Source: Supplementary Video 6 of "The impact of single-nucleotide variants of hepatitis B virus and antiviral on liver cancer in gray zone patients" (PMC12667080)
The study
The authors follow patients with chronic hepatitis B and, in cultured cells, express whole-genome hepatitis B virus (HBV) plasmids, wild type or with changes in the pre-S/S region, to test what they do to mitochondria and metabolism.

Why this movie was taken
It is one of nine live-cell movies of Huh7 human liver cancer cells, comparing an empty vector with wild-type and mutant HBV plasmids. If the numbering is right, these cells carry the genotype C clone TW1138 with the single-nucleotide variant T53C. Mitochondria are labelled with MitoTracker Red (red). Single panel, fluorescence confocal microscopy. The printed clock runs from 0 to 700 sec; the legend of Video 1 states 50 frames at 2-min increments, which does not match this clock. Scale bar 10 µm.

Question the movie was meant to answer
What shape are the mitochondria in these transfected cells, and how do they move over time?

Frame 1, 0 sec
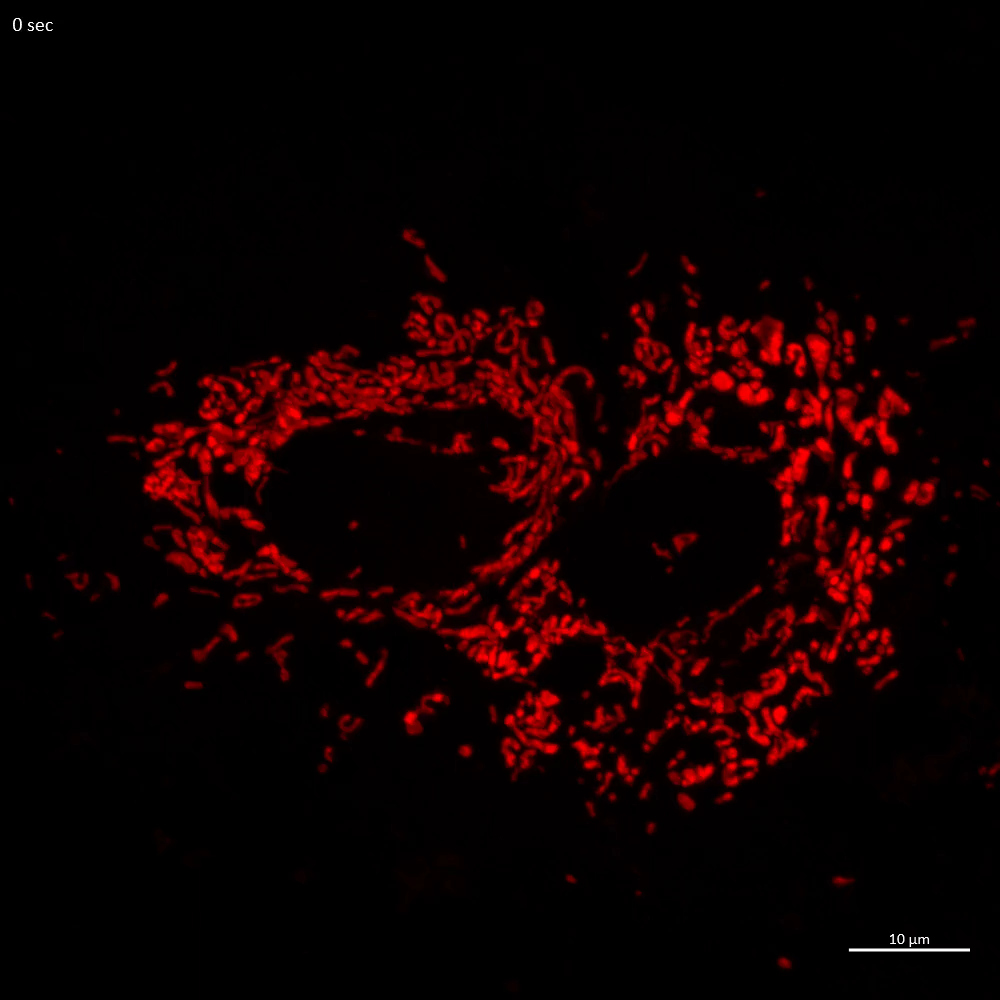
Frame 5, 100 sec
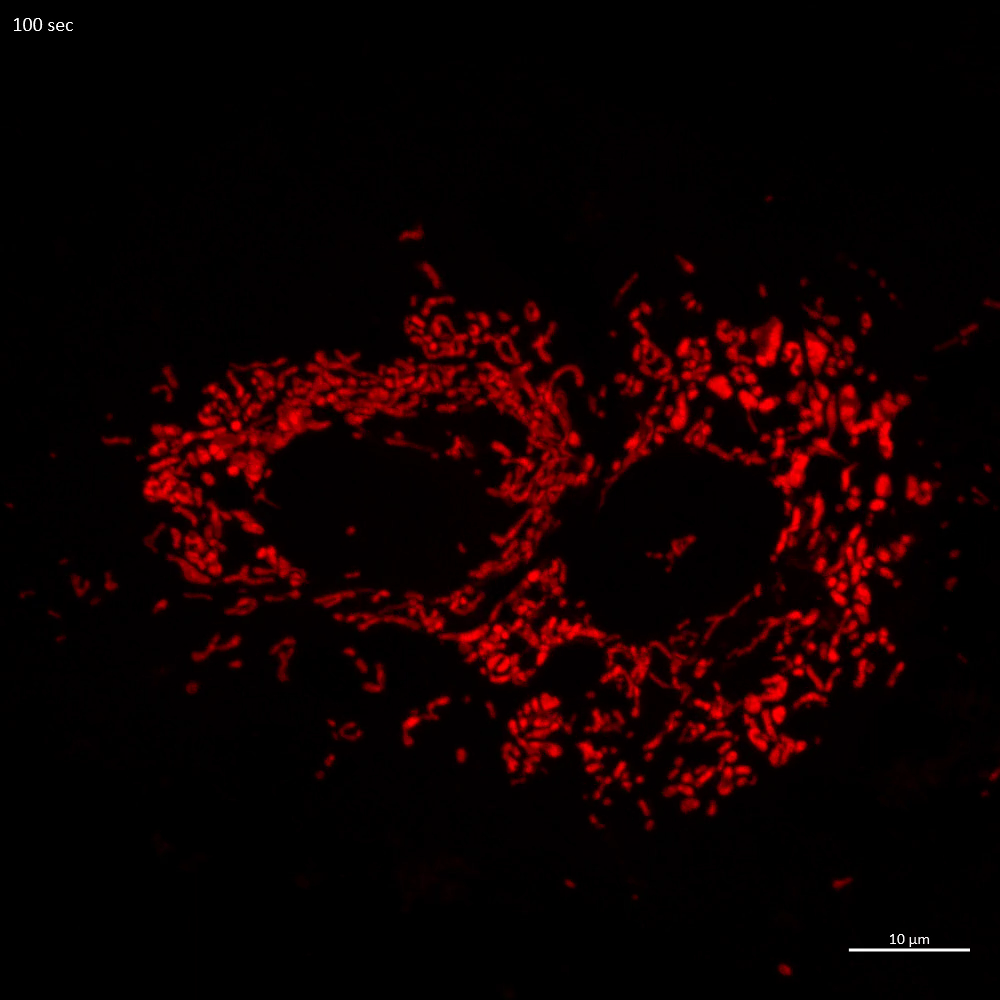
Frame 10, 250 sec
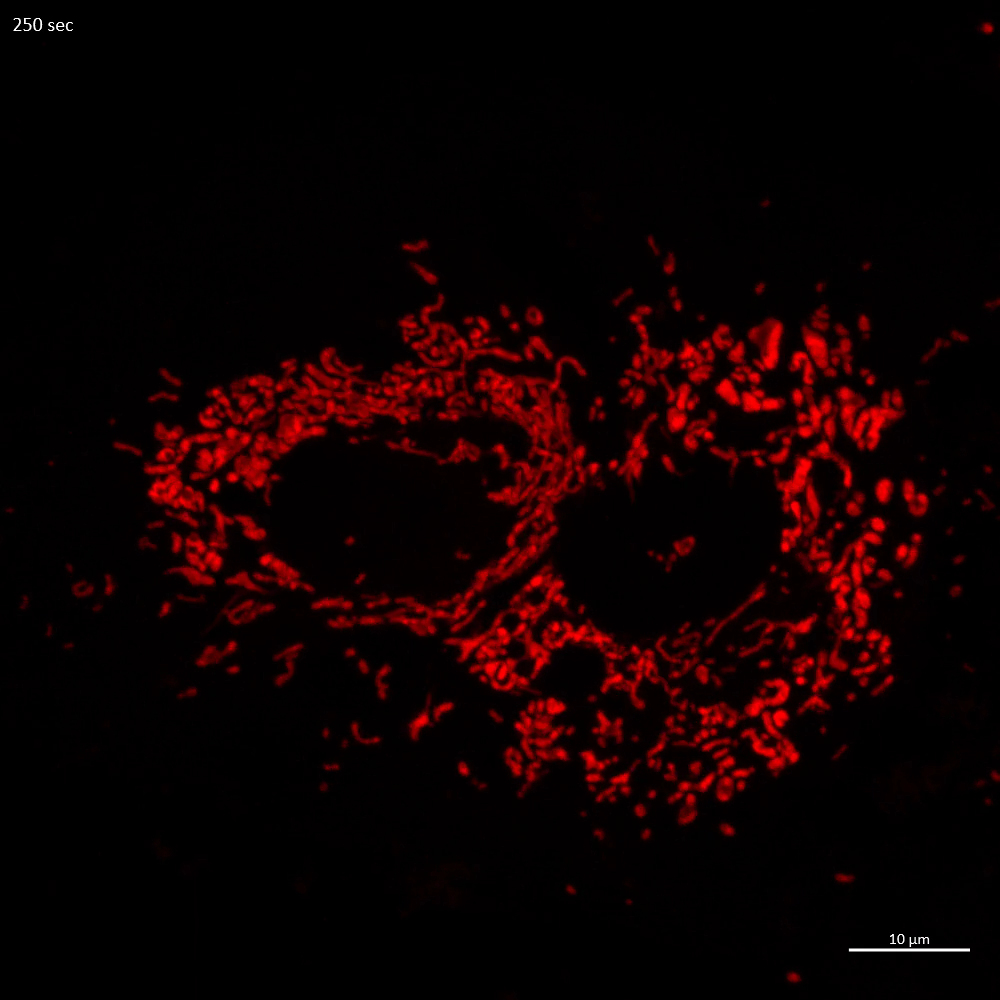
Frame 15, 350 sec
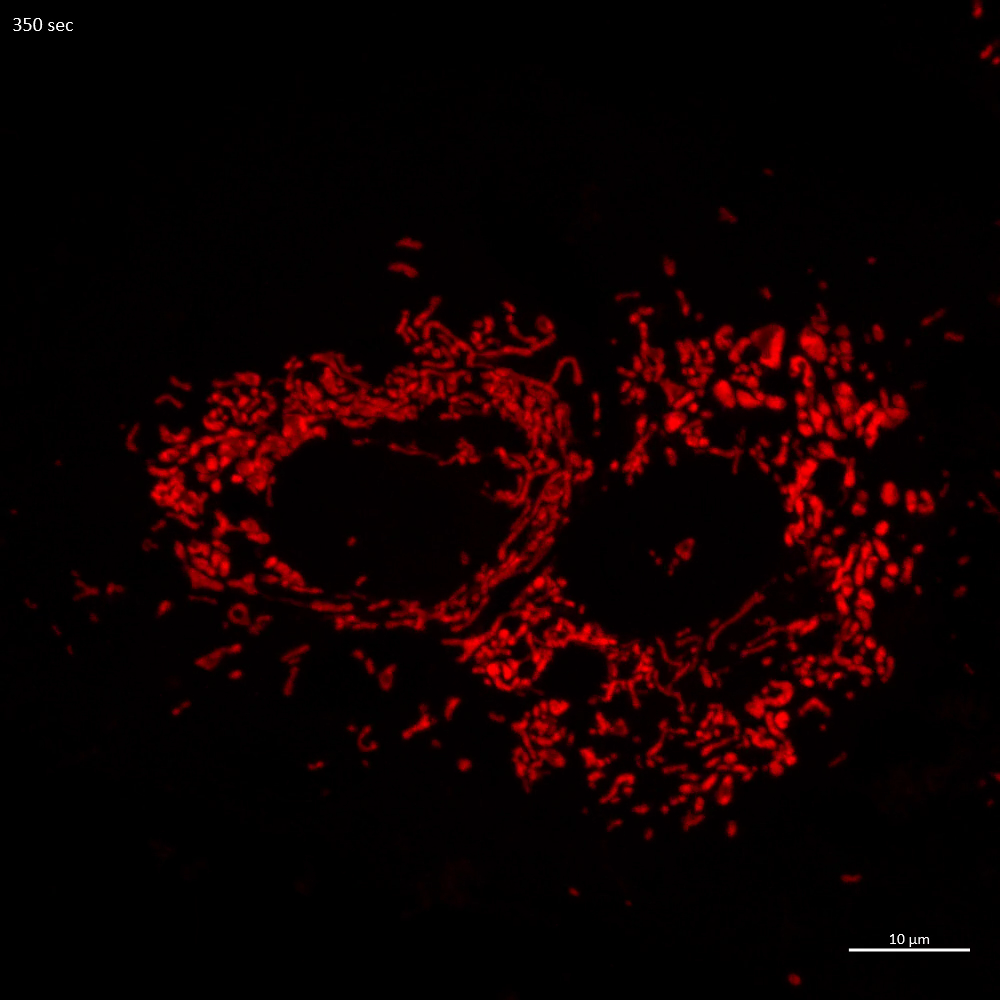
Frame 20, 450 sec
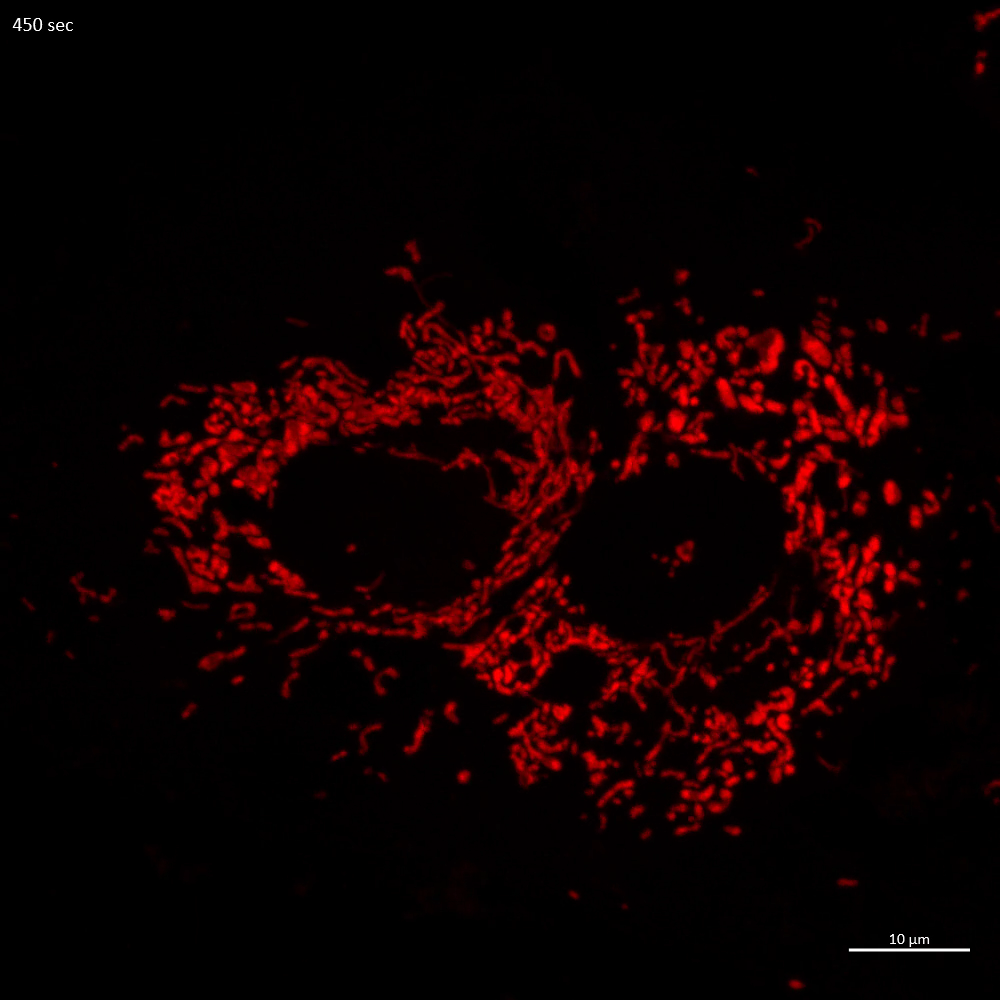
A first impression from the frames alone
A small group of mitochondria stays over or inside the nuclear outline and remodels without leaving. Seen: one larger irregular mitochondrion and a few dots stay isolated in the otherwise empty nuclear area at every clock time, in roughly the same arrangement. The larger piece changes from elongated to compact or hollow-looking and carries a pointed tail around 500 s. No in-plane link to the perinuclear mass appears. Known: a nucleus can be grooved or invaginated, and cytoplasm also lies above and below it. Inference: the group may be trapped in a nuclear groove or a thin cytoplasmic layer, which would explain active shape change with almost no net travel. A smaller piece in the left nuclear outline behaves similarly.

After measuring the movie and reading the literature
Mitochondria parked over a nucleus keep changing shape
In one liver cancer cell a few mitochondria sit within the outline of the nucleus in all 14 pictures taken over about 12 minutes, changing shape but moving little; they probably lie in a thin layer or dent of cytoplasm against the nucleus, but this could not be tested without depth images.

The tests that would decide the question - z-stacks, an envelope label, a microtubule label - cannot be run on these files. What is seen is one group in one cell.

In the right-hand cell a small constellation of mitochondria sits well inside the dark oval taken to be the nucleus, in 14 of 14 distinct stills that make up the 33-frame file. It is far brighter than the void and never nearer than about 4.3 um to its edge. Between 50 and 100 s a short rod becomes beads in a Y; the larger neighbour changes from a wedge to a ring-like body and at about 500 s carries a thin tail, in 1 of 14 stills. Net travel is small: 0.34 um for the group and 0.46 um for the large piece, against a median of 1.37 um for 32 blobs followed the same way. This is weak evidence for restraint: the large piece lies at about the 10th percentile, its step size is ordinary, drift is uncertain by up to 0.5 um, and its offset from the void centre shifted by about 0.9 um.

Trapping in a groove is untested. The Methods mention 20 z slices without saying whether a slice or a projection is shown. The dots are as sharp and bright as mitochondria elsewhere, as expected for an invagination in the focal plane, but equally for a projection. No link to the rim appears in 14 stills, which suits a pocket.

Other movies favour an ordinary reading. Isolated pieces appear in 3 of 5 movies opened, dim in two, and by eye not in the vector or probable wild-type movie; an automated count failed to confirm that absence. In file 15, one nucleus, a lone rod is followed in one still by a long tubule reaching its position from the rim, then forks and rings, then a lone rod. That suggests exchange with the network, in a different cell and with identity inferred. In the main movie's left nucleus pieces come and go as arcs while one dot persists. In Supplementary Fig. 6, dots and an arc overlie DAPI nuclei even in cells without visible HBsAg, so no need for the virus is shown.

I favour a thin cytoplasmic layer or shallow dent (about 58%) over a groove or invagination (about 35%). The source passages read do not mention it. The nearest paper opened, PMC6824578, already shows mitochondria in nuclear invaginations of hepatoma cells; in heart cells, PMC7140638 states that confocal imaging cannot separate invaginated from intranuclear mitochondria. What is left as new is one live record of shape change with little net travel.

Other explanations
(1) Groove or deep cytoplasm-filled invagination (type II nucleoplasmic reticulum): about 35%. For: same sharpness and brightness as mitochondria elsewhere in the image, isolation in 14 of 14 stills, low net travel, known in hepatoma cells. Against: no envelope label; no haze clearly beyond the blur ring (inconclusive); sharpness is expected in a projection too. (2) Mitochondria truly in the nucleoplasm: about 2%. Seen by electron microscopy in about 1% of heart nuclei; that paper says confocal cannot separate this from invagination. (3) Not mitochondria (nucleoli, dye aggregates): about 2% for this group, as brightness, width, branching and tail match mitochondria; open for dim, nearly fixed spots in file 19's lower nucleus. (4) Focus drift or rotation as the whole cause of shape change: about 3%; dots keep width and brightness, but total group signal falls from about 45,500 to 38,300 while the whole frame falls about 8%, so slight z-shift or bleaching may contribute. (5) Repeated frames giving false persistence: excluded, 14 distinct stills remain.

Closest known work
Nearest opened: PMC6824578 (passages): genotoxin-induced type II nucleoplasmic reticulum in Hep3B cells contains mitochondria by electron microscopy and TOM20 staining; such foci were rarer in Huh7. Same: mitochondria within the nuclear outline of human hepatoma cells. Differs: envelope shown, toxin-induced, mitochondrial motion not followed in the passages read. Left as new: one live record of a group that changes shape with little net travel. PMC9243388 (passages): review of nucleoplasmic reticulum; cites Lui 2003 on HeLa nuclear tubules with involvement of mitochondria (Lui 2003 not opened). PMC7140638 (passages): mitochondria in cardiomyocyte nuclei; says confocal cannot separate invagination from nucleoplasm. PMC3855539 (passages): HBV in Huh7 gives fragmentation and perinuclear clustering; nothing on mitochondria inside nuclear outlines in those passages. PMC12396426 (abstract only): mitochondria clustered around the nucleus under confinement.

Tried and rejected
Automated counts of objects in nuclear voids: first run returned nothing; second was contaminated by rim mitochondria, gave objects also in vector (14 and 12 of 23 stills) and wild type (19 of 19), and failed on several nuclei, so the absence in those two movies rests on viewing sampled stills. Group position relative to the void centre changed from (6.5, 3.8) to (2.4, 14.2) px, about 0.9 um, which goes against strict co-movement with the nucleus; the void edge is redrawn by mitochondria entering it, so this was not given weight. Haze rings were inconclusive. Five literature queries on invaginations or intranuclear mitochondria and one on HBV found no live record of the same behaviour in Huh7; a limited search.

